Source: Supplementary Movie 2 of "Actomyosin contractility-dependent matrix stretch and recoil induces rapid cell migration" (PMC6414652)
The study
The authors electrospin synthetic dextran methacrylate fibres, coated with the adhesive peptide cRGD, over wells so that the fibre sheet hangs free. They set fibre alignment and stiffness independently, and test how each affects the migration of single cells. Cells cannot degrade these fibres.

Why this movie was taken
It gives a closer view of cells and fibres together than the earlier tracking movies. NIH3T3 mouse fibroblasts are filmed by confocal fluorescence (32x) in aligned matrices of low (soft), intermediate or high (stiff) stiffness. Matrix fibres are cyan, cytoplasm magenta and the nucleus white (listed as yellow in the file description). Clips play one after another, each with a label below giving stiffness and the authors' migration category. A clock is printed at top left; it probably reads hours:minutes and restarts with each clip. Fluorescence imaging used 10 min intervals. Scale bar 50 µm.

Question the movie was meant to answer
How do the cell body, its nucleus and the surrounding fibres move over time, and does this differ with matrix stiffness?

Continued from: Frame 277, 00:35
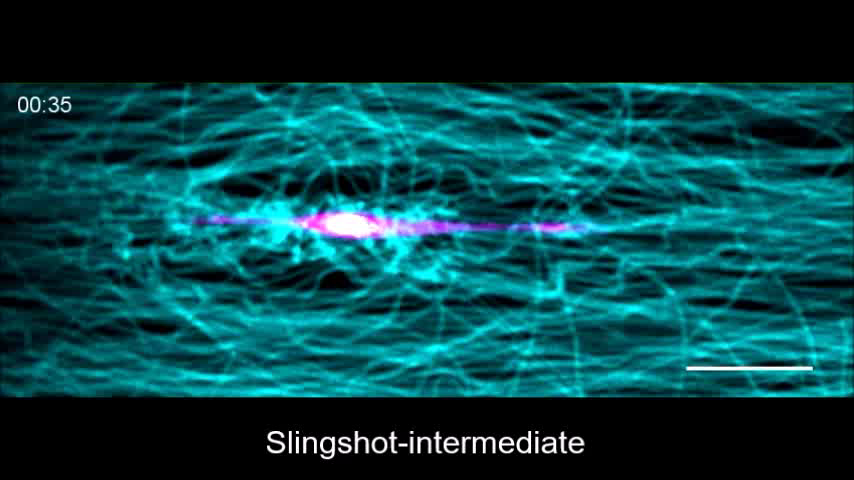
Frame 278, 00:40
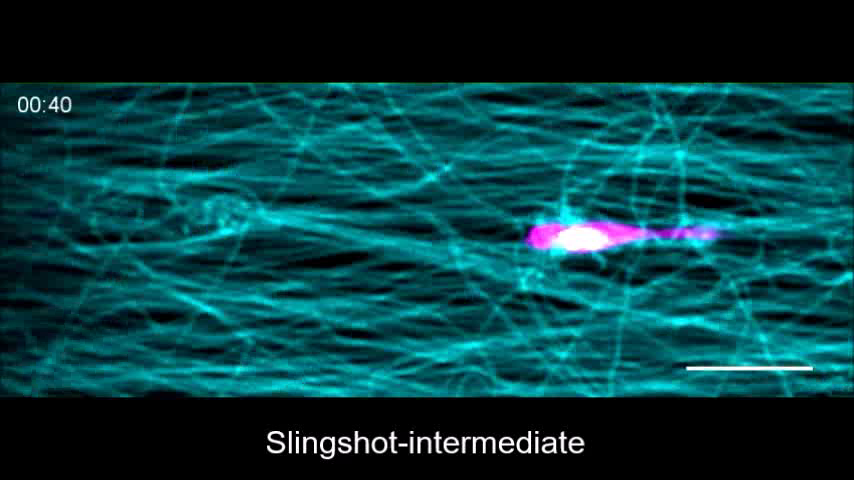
The fibroblast has fired: its rear has let go and the cell has shot forward, its nucleus jumping about 90 µm in one clock step after gaining only 2 to 3 µm in the last. The rear end advances about 130 µm and the tip about 50 µm, halving the span from roughly 165 to 80 µm and leaving the rear blunt.

The matrix recoils with it. The dense tangles flanking the body are gone, the arched gaps have closed and fibres run straighter. Along the sheet's margins strands barely move behind the cell but spring forward about 10 to 25 µm ahead of it, although matching beside the cell is uncertain. Contraction alone would not carry the tip forward, so stretched fibres probably pulled the attached front along while actomyosin drew in the body. Timing cannot be resolved here, but in this study's transmitted-light movie a similar cell jumps about 20 µm within one second, far too fast for protrusion, which favours elastic recoil.

The tangle was thus mostly stored elastic strain. A curled knot far behind, with straight strands fanning from it, probably remains from the rear tangle and suggests incomplete recovery. No cytoplasmic signal stays on it, whereas in the study's paxillin movie a strip of tail and its adhesions stay behind on the fibres; here the rear either detached cleanly or left too little to see. Fibres already brighten against the cell, perhaps carried along or newly gripped.

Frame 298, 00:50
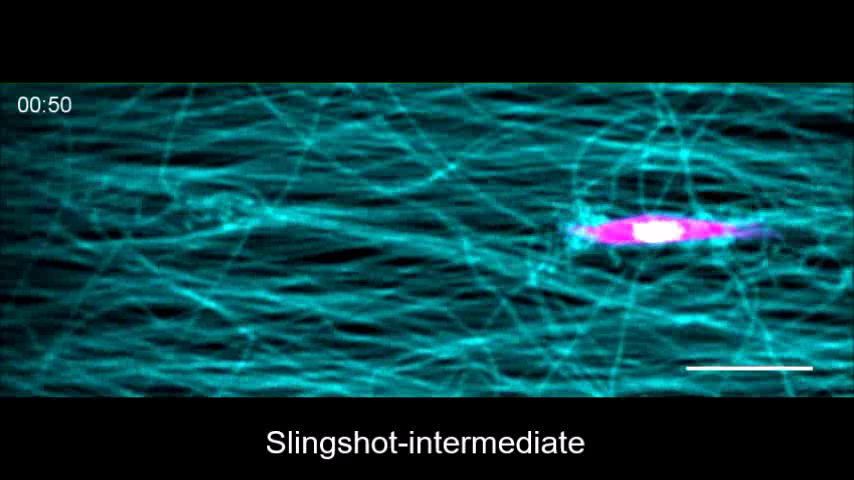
After its slingshot release, the fibroblast is settling back into a spindle, its nucleus catching up with the front. By 00:45 the nucleus advances about 21 µm, but the rear only 12 µm and the tip 9 µm, so it slides from near the rear to mid-cell. The narrow neck ahead of it fills, probably as actomyosin drives nucleus and cytoplasm forward. By 00:50 the nucleus slows to about 9 µm while the tip reaches 13 µm, suggesting renewed protrusion. Overall length stays near 80 µm.

The tangle that flanked the nucleus is now at the cell's narrowed rear, having been carried forward only about 6 µm. The rear probably still grips it, perhaps the start of a new anchor. Strands beside the front lean a few micrometres forward and gather against the flank, so here the body seems to drag matrix with it, although late elastic recoil could contribute.

The far knot barely changes over these 10 min, which fits entanglement, although recovery slower than this cannot be excluded.

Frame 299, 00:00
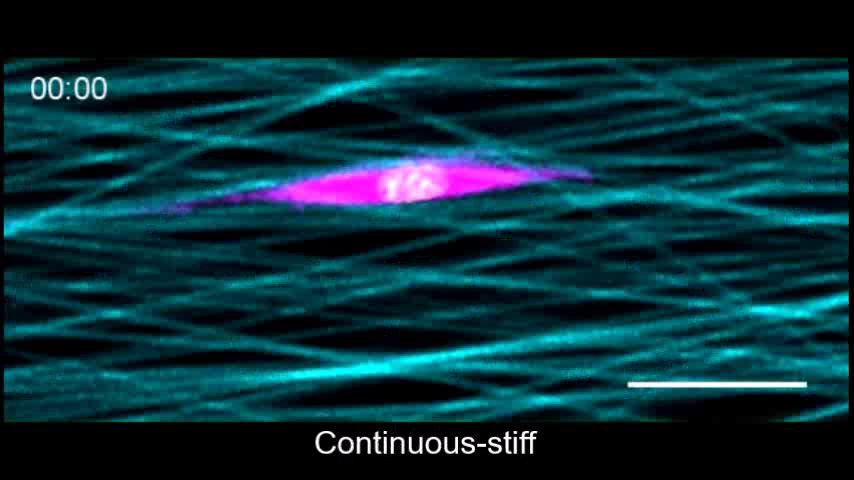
This is a new fibroblast in a stiff sheet, so the slingshot cell's story ends here. The cell is spread as a slender spindle about 125 µm long and lies along the fibres, with a long, faint process at one end and a shorter taper at the other. It probably holds integrin–cRGD contacts along much of its length. The authors call it "continuous", but one still cannot show direction; the longer process could be a trailing tail or a probing front.

The matrix shows little sign of being gathered. Fibres beside the cell run nearly straight, without the cuffs, tangles or arched gaps seen in softer sheets, although the strands along one flank follow the cell's outline. Stiff fibres probably resist actomyosin traction with little bending, but the cell could also simply be pulling weakly now. If stiffness is the reason, these strands should stay nearly fixed as the cell moves.

The nucleus, about 20 by 11 µm, is elongated along the cell, perhaps by tension or lateral confinement, and its mottled signal probably reflects uneven chromatin.

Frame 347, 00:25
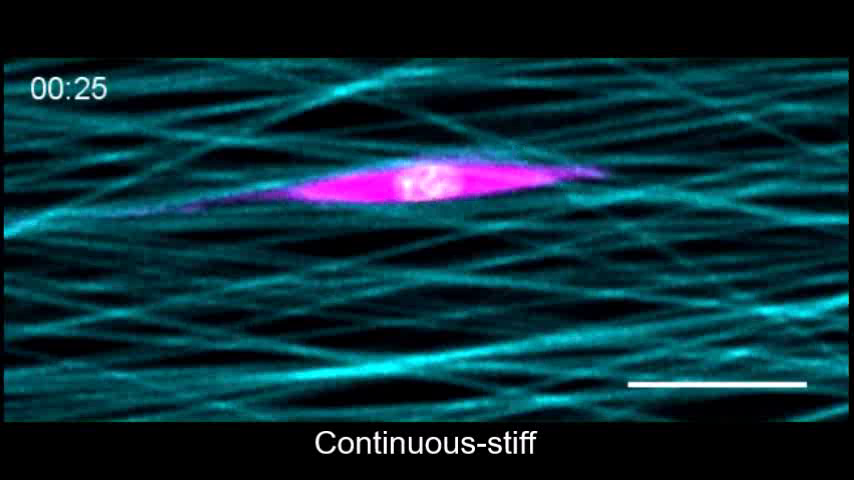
The fibroblast is creeping toward its shorter taper without visibly deforming the stiff matrix, so the longer process is a trailing tail. Its nucleus advances only about 4 µm in 25 min, nearer 3 µm once a small drift of the whole sheet is allowed for, with no jump, roughly a tenth of the continuous intermediate cell's pace. The front gains about 5 µm in small advances and pauses, while the rear shoulder of the body moves up about 6 µm. The faint tail stays drawn out along its fibres, so rear contacts probably persist and slow the cell.

Neighbouring fibres stay straight and shift together by only about 1.5 µm, near and far from the cell alike, which is drift and not recruitment. This is expected if stiffness resists actomyosin pulling. With little recoverable strain, the matrix offers no slingshot-like boost, but weak pulling would also leave fibres still, since force is not measured.

A small cytoplasmic protrusion appears along the front flank at 00:05, fades, and returns briefly at 00:20. These are probably side probes of adjacent strands that fail to stabilise, leaving the cell's polarity along the fibres unchanged.

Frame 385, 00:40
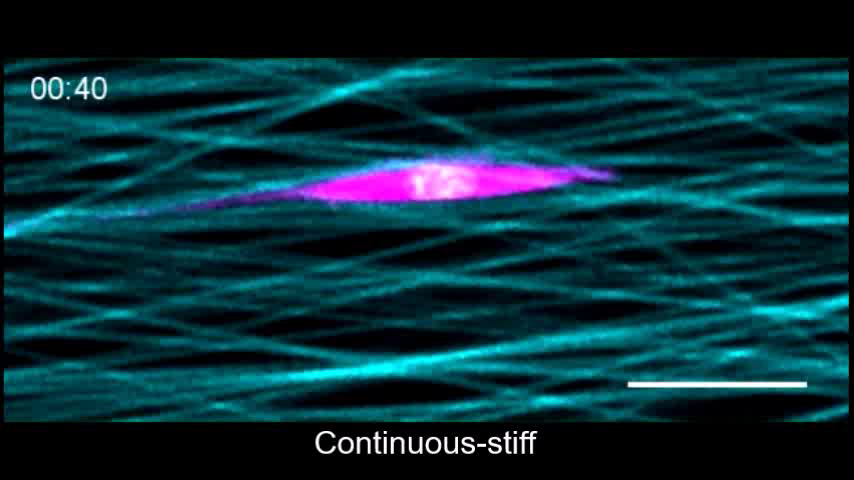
The fibroblast keeps creeping in the same direction, and a muted version of reach-then-follow now shows. The tip extends about 2 to 3 µm by 00:35 and then stalls. The nucleus gains a little over 1 µm at each clock step, about 3.5 µm in all, and the rear shoulder of the body moves up about 3 µm, nearly all after 00:30. Cytoplasm fills the base of the front taper, so contraction is probably moving the body toward a tip that holds its place. The pace against the fibres is roughly twice that of the first 25 min, but still without a surge.

The nucleus keeps its length and roughly the same pattern of bright spots, suggesting it is carried along without obvious rolling or squeezing.

The tail remains drawn out along its fibre, so rear release is at best partial. Neighbouring strands, including those just ahead of the tip, stay straight and essentially fixed as the body advances. This meets the earlier prediction for stiff fibres, although weak pulling still cannot be excluded.

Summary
NIH3T3 fibroblasts probably move here by gripping cRGD-coated fibres through integrins, pulling with actomyosin and releasing their rear. How they move appears to depend on how far the fibres yield and how promptly the rear lets go.

The soft-matrix cell stayed compact and travelled about 150 µm without pausing through 00:50, alternating reaches with pulls. It gathered fibres into a cuff that mostly relaxed behind it.

The first intermediate cell spanned about 160 to 185 µm and advanced steadily. Its stretched tail slipped forward from 00:25 to 00:30, and a kinked strand straightened.

The second intermediate cell held dense fibre tangles, reeled in strands ahead by 10 µm or more, withdrew its rear tip by 00:35, then jumped at 00:40 as most of the tangle opened. By 00:50 its nucleus had moved to mid-cell.

The stiff-matrix cell crept about 8 µm in 40 min, 6 to 7 µm of it relative to the fibres, with its tail drawn out among fibres that only drifted slightly together. The 5 min clock steps agree with the study's other close-up movies, so the stated 10 min interval probably belongs to the overview imaging.

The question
Partly answered. How body, nucleus and fibres move is shown clearly. In soft matrix, all three move in repeated small cycles (00:00 to 00:50). In the slingshot cell, fibres converge while the nucleus gains little (00:00 to 00:35), then it jumps about 90 µm as the fibres recoil (00:35 to 00:40). A similar jump in the study's transmitted-light movie takes about one second, as expected of elastic recoil. In stiff matrix, body and nucleus creep together past straight fibres (00:00 to 00:40).

These differences fit stiffness limiting fibre recruitment, but each clip shows one chosen cell. In the study's bead movie, another stiff-matrix cell advances about 50 µm in 65 min, also past nearly motionless fibres. Still fibres are thus repeated, but slow creeping is not a fixed property of stiff matrix. The soft cell there is about 90 µm long and travels about 56 µm in an hour, so the compact, fast cell here may not be typical. The two intermediate cells also differ markedly, so stiffness category alone does not set the mode. Neither force nor adhesion was measured.

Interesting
1. The slingshot cell left a curled knot that barely changed from 00:40 to 00:50, whereas the soft cell's knot unravelled within one clock step. Some strands may entangle or bond permanently, leaving a track for later cells. I am moderately confident that it persists for these 10 min, but not why. Removing the cells or relaxing them with a myosin inhibitor, then imaging for hours, would test recovery.

2. The slingshot nucleus lagged while cytoplasm filled the front process, and reached mid-cell only after release. The tangle, or rear adhesions, may restrain it. The lag is clear; the cause is a guess. Cutting tangle fibres by laser, or disrupting nuclear–cytoskeletal links, would separate these.

3. The rear can let go in different ways. The first intermediate cell's tail slipped, then slowed near a hooked strand that became a bright bead, and neither intermediate cell visibly left cytoplasm behind. In the study's paxillin movie, by contrast, a tail strip with its adhesions stays on the fibres and recoils about 20 µm. Stepwise re-catching may prevent one large release, but my confidence is low, because it happened once. Imaging labelled paxillin with fibres and lowering cRGD density would show whether adhesion strength decides between slipping, clean detachment and tearing.

